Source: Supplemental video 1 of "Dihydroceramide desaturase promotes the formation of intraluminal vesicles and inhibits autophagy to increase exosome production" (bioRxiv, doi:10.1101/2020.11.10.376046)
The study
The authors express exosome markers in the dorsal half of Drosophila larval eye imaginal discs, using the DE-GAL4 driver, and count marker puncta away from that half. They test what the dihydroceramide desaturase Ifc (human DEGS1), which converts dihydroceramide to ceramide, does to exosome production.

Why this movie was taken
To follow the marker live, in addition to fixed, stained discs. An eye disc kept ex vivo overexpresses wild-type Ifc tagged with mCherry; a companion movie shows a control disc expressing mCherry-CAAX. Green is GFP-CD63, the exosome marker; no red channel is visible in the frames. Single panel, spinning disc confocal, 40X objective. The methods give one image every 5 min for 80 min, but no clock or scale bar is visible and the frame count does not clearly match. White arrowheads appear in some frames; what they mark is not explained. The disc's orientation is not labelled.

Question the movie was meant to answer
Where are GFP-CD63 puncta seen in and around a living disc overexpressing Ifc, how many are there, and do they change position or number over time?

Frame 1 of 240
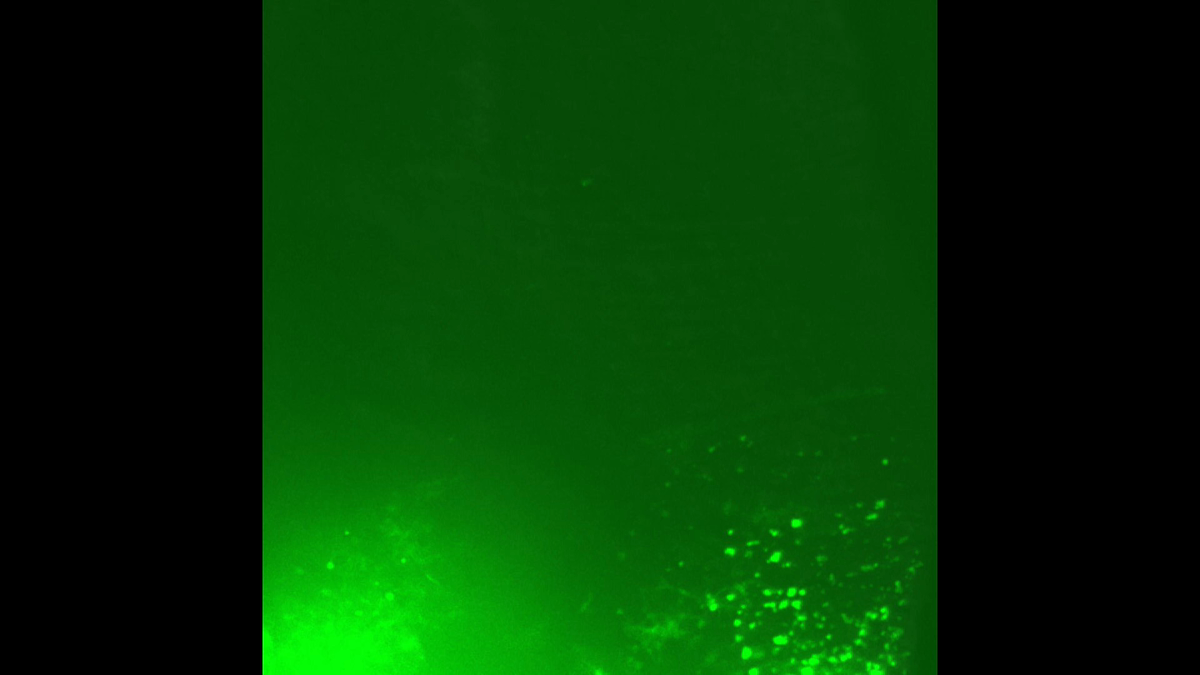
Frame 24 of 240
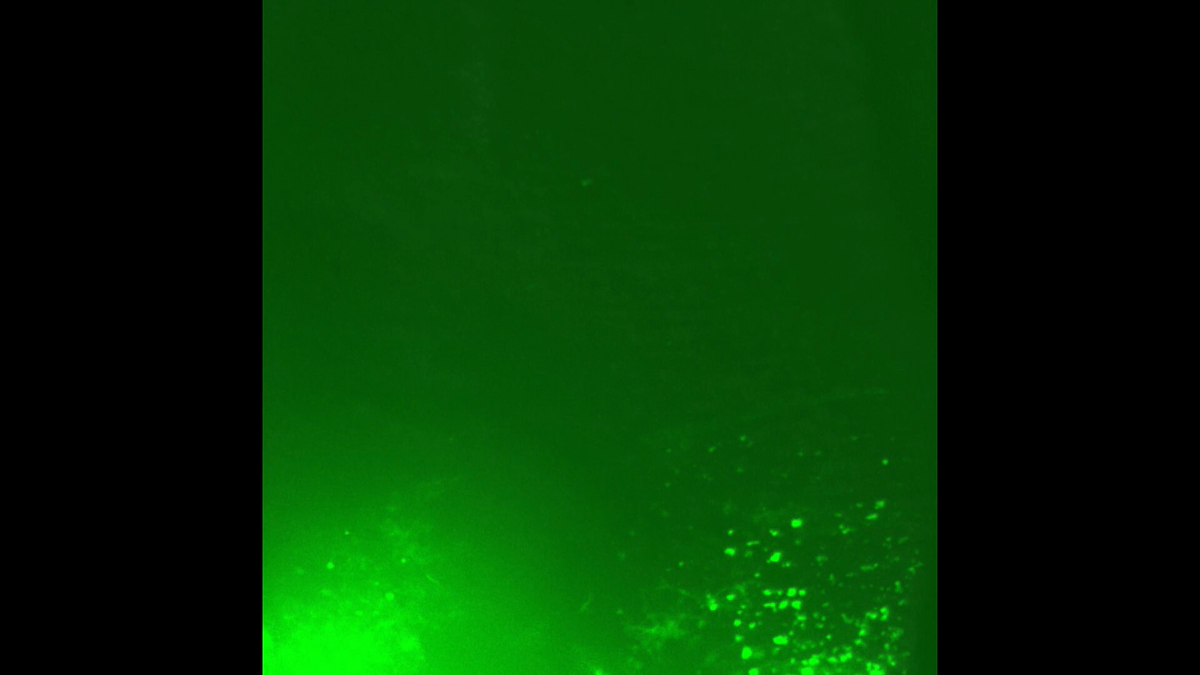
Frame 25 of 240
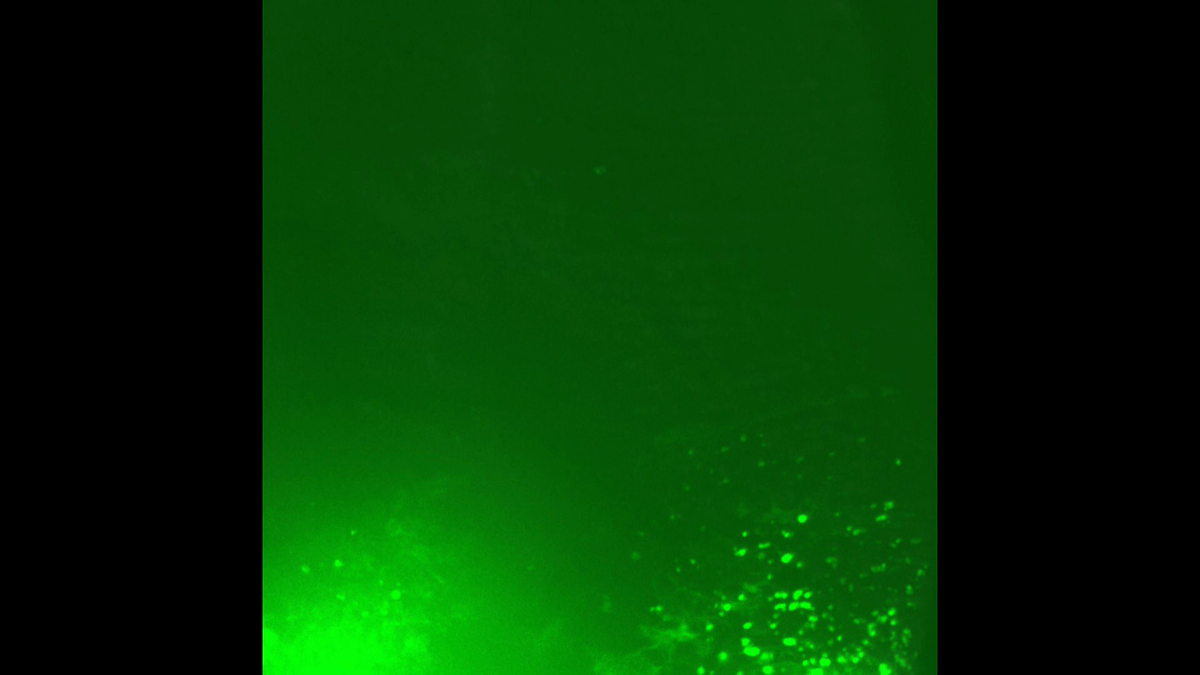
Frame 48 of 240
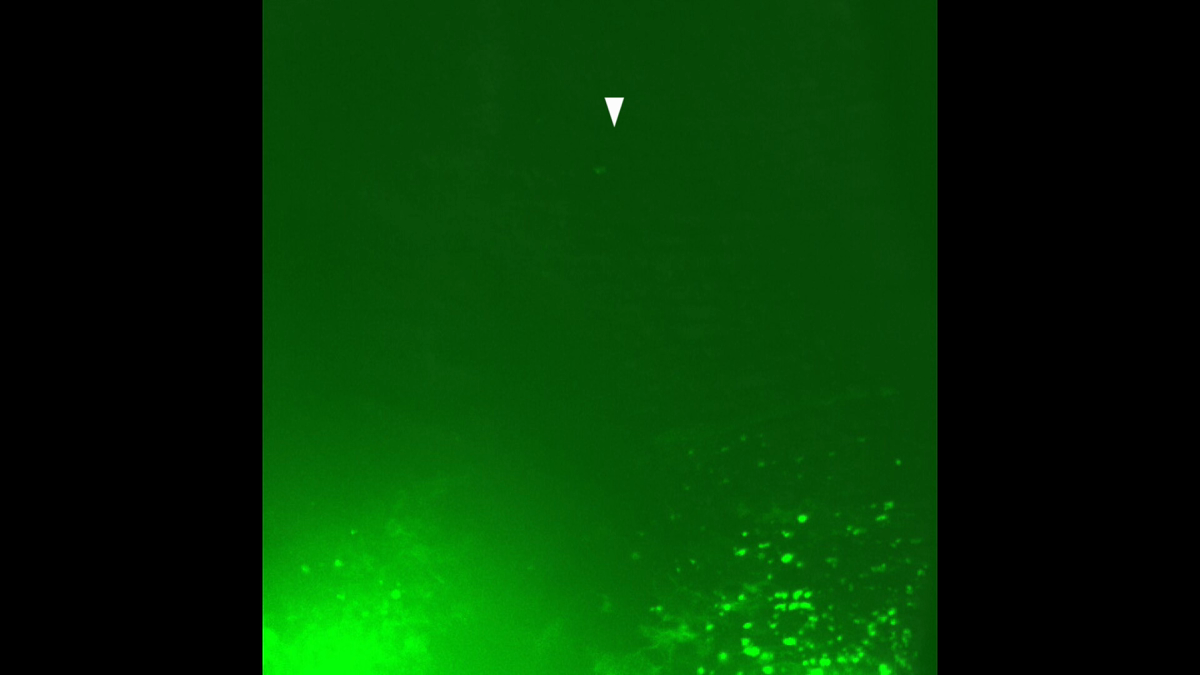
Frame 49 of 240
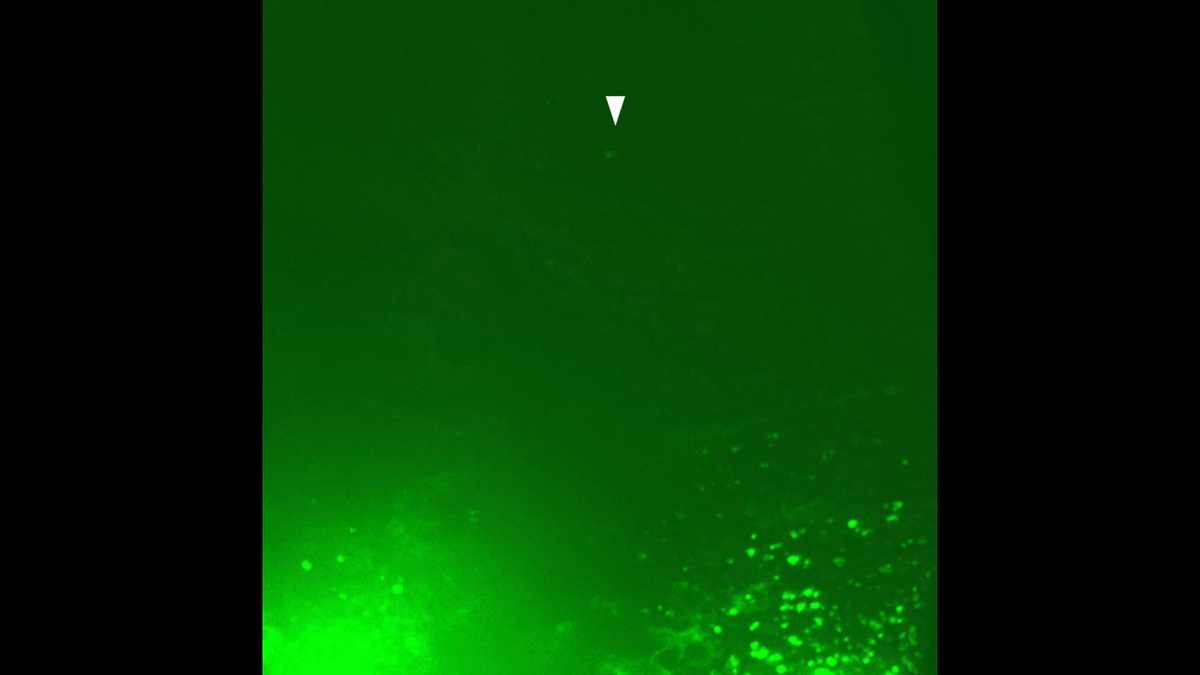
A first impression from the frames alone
Distant marker moves as part of a decelerating, divergent tissue movement and not as independently travelling vesicles. Seen: the clear distant punctum moves outward at all nine image changes, with steps roughly halving by the end. The puncta group moves sideways and slightly inward, while the brightest tissue and the punctum just beyond it hardly move. By rough contact-sheet estimates, displacement rises with distance from that stationary punctum: near zero there, intermediate for the dim inner spot, largest for the clear punctum. Rigid drift or rotation would not give this. Inference: a layer is spreading or sliding away from a pinned mass and relaxing, as a viscoelastic sheet might after mounting. Much of the apparent exosome travel would then be tissue strain. Flow that slows with time remains possible.

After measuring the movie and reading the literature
Distant exosome-marker spot rides on moving background
In one live fly eye disc, most of the outward travel of one far-off glowing spot is shared by the faint background around it, probably tissue, although the spot moves slightly further outward than that background and the reason is unknown.

What could not be tested comes first. The movie has no membrane label and no depth information, shows one disc, and offers one distant spot tracked without gaps. Whether the moving background is tissue, and why it moves, is not shown.

The question is whether the clear GFP-CD63 spot far from the bright tissue travels by itself. The file holds ten images. The spot moves outward in all nine changes, 131 pixels in total, and its steps fall from about 18.7 to 10.3 pixels. A punctum just beyond the brightest mass moves only 17 pixels and brightens in place. Rigid drift and rotation do not fit; a smooth, position-dependent field does.

The dim background is textured, and it moves too. With spots and arrowheads removed before filtering, I followed texture in seven overlapping windows beside and below the spot. In 60 of 63 window-steps the match beat mirrored-image nulls, and 42 of 63 also agreed with the spot within 5 pixels. At the spot's own height, texture recovered 0.89 of its motion, and after removing the shared slowing its step lengths still correlated at 0.91. Windows lower down recovered less, about 0.8.

The carriage is not complete. The spot went further outward than texture in 59 of 60 accepted window-steps, and a second, fainter spot did so in 6 of 7. The windows overlap, so these are not independent counts, but the sign is constant and subtracting a fixed pattern did not remove it. A strain gradient, a different depth, matching bias or a little travel of its own could each explain it. Texture also matched poorly across two images (35 of 56).

I conclude that most of this spot's displacement is shared with its background (82%), and that full carriage is undecided. The reader's stronger picture is not established: 'pinned' and 'viscoelastic' are guesses, the puncta group shortens sideways while the upper area expands, and the dim inner spot has no reliable track. Settling, flattening or rolling through the optical plane fits as well.

The control disc also deforms unevenly, without clear slowing, but its distant spot is detected in one image only, so co-motion cannot be tested there. Nothing links the motion to Ifc.

The paper cites the videos only for puncta number, and its figures of this genotype are fixed discs. Drift of cultured discs is known. What is new is a caution for this movie: spot positions should be read relative to the moving background.

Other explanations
1. Independent travel as main cause: AGAINST, background at A's height moves 0.89 as far and shares its step-to-step changes. 6%. A smaller own component: FOR, constant outward sign in 59 of 60 window-steps for A and 6 of 7 steps for E; AGAINST, strain gradient or depth could give it. 30%.
2. Rigid drift or rotation: AGAINST, residual 2.5-6.5 px and D nearly still. 3%.
3. Zoom: FOR, divergence positive in 9 of 9 changes; AGAINST, rightward motion in the puncta group falls from 106-117 px at x=630 to 66 px at x=870. 3%.
4. Roll, settling or flattening through one plane: FOR, D brightens in place and spots fade in and out; texture loses match at lag 2; no z data. 40% as the mechanism, inside the shared-motion reading.
5. Fluid carrying texture and spot: FOR, slowing; AGAINST, texture keeps enough pattern to match across one image and its field joins the puncta group; weak match at lag 2 leaves this open. 10%.
6. Compression dragging texture: I used the last frames of each block, after what I take to be a keyframe (inference); far windows move too. 4%.

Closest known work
Nearest opened: PMC12180983 (passages) lists sample drift in live disc imaging as a known problem, with stable mounting as the remedy. PMC5042436 (passages) embeds eye and wing discs in agarose to stop drift out of focus. Same preparation and problem; no CD63 spots or spot-versus-background test in what I read.
PMC7190671 (passages): 85% of CD63 deposits from cultured migrating cells are immotile (under 2 um) and adhere to the substrate; consistent with attached puncta being carried, but in cell culture.
PMC5688094 (abstract only): separates diffusion from advection of vesicles inside fly oocytes.
Left as new: only the measurement that, in this one published movie, most of one distant CD63 spot's displacement is shared with its background.

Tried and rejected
Results against or weakening the reading: (a) A outward of texture in 59 of 60 window-steps, E in 6 of 7. (b) Lag 2: 35 of 56 above null, 41 of 56 after fixed-pattern removal; only 1 of 8 at A's height both times; where matches were within tolerance they recover 0.74-0.90. (c) Of 63 lag-1 window-steps, 21 were below null or over 5 px from A; the three windows reaching below A agree in only 14 of 27. (d) Detrended correlation in the 'right' window was 0.08, from one false match; 0.91 after fixed-pattern removal. (e) In a check the centred window failed at step 3 and 'left' at step 5; 'right' had two steps at NCC 0.16, inside the null range. (f) Flickering spots: cubic-fit residuals were B 10.7 of 30, B2 13.9 of 15, C 4.0 of 11, F 5.6 of 26, G 6.6 of 9 px; identities uncertain, so not used, but they do not support carriage. E keeps 17 of 107 px. (g) D is misplaced by 7-30 px by texture fits, so linear growth from D is approximate. (h) Texture at (560,370) and (380,110) was near null.
Discarded: a check's match on A, since the filter halo of A could drive it. My earlier 0.95 and 0.98 correlations were inflated by shared slowing and are replaced by detrended values.

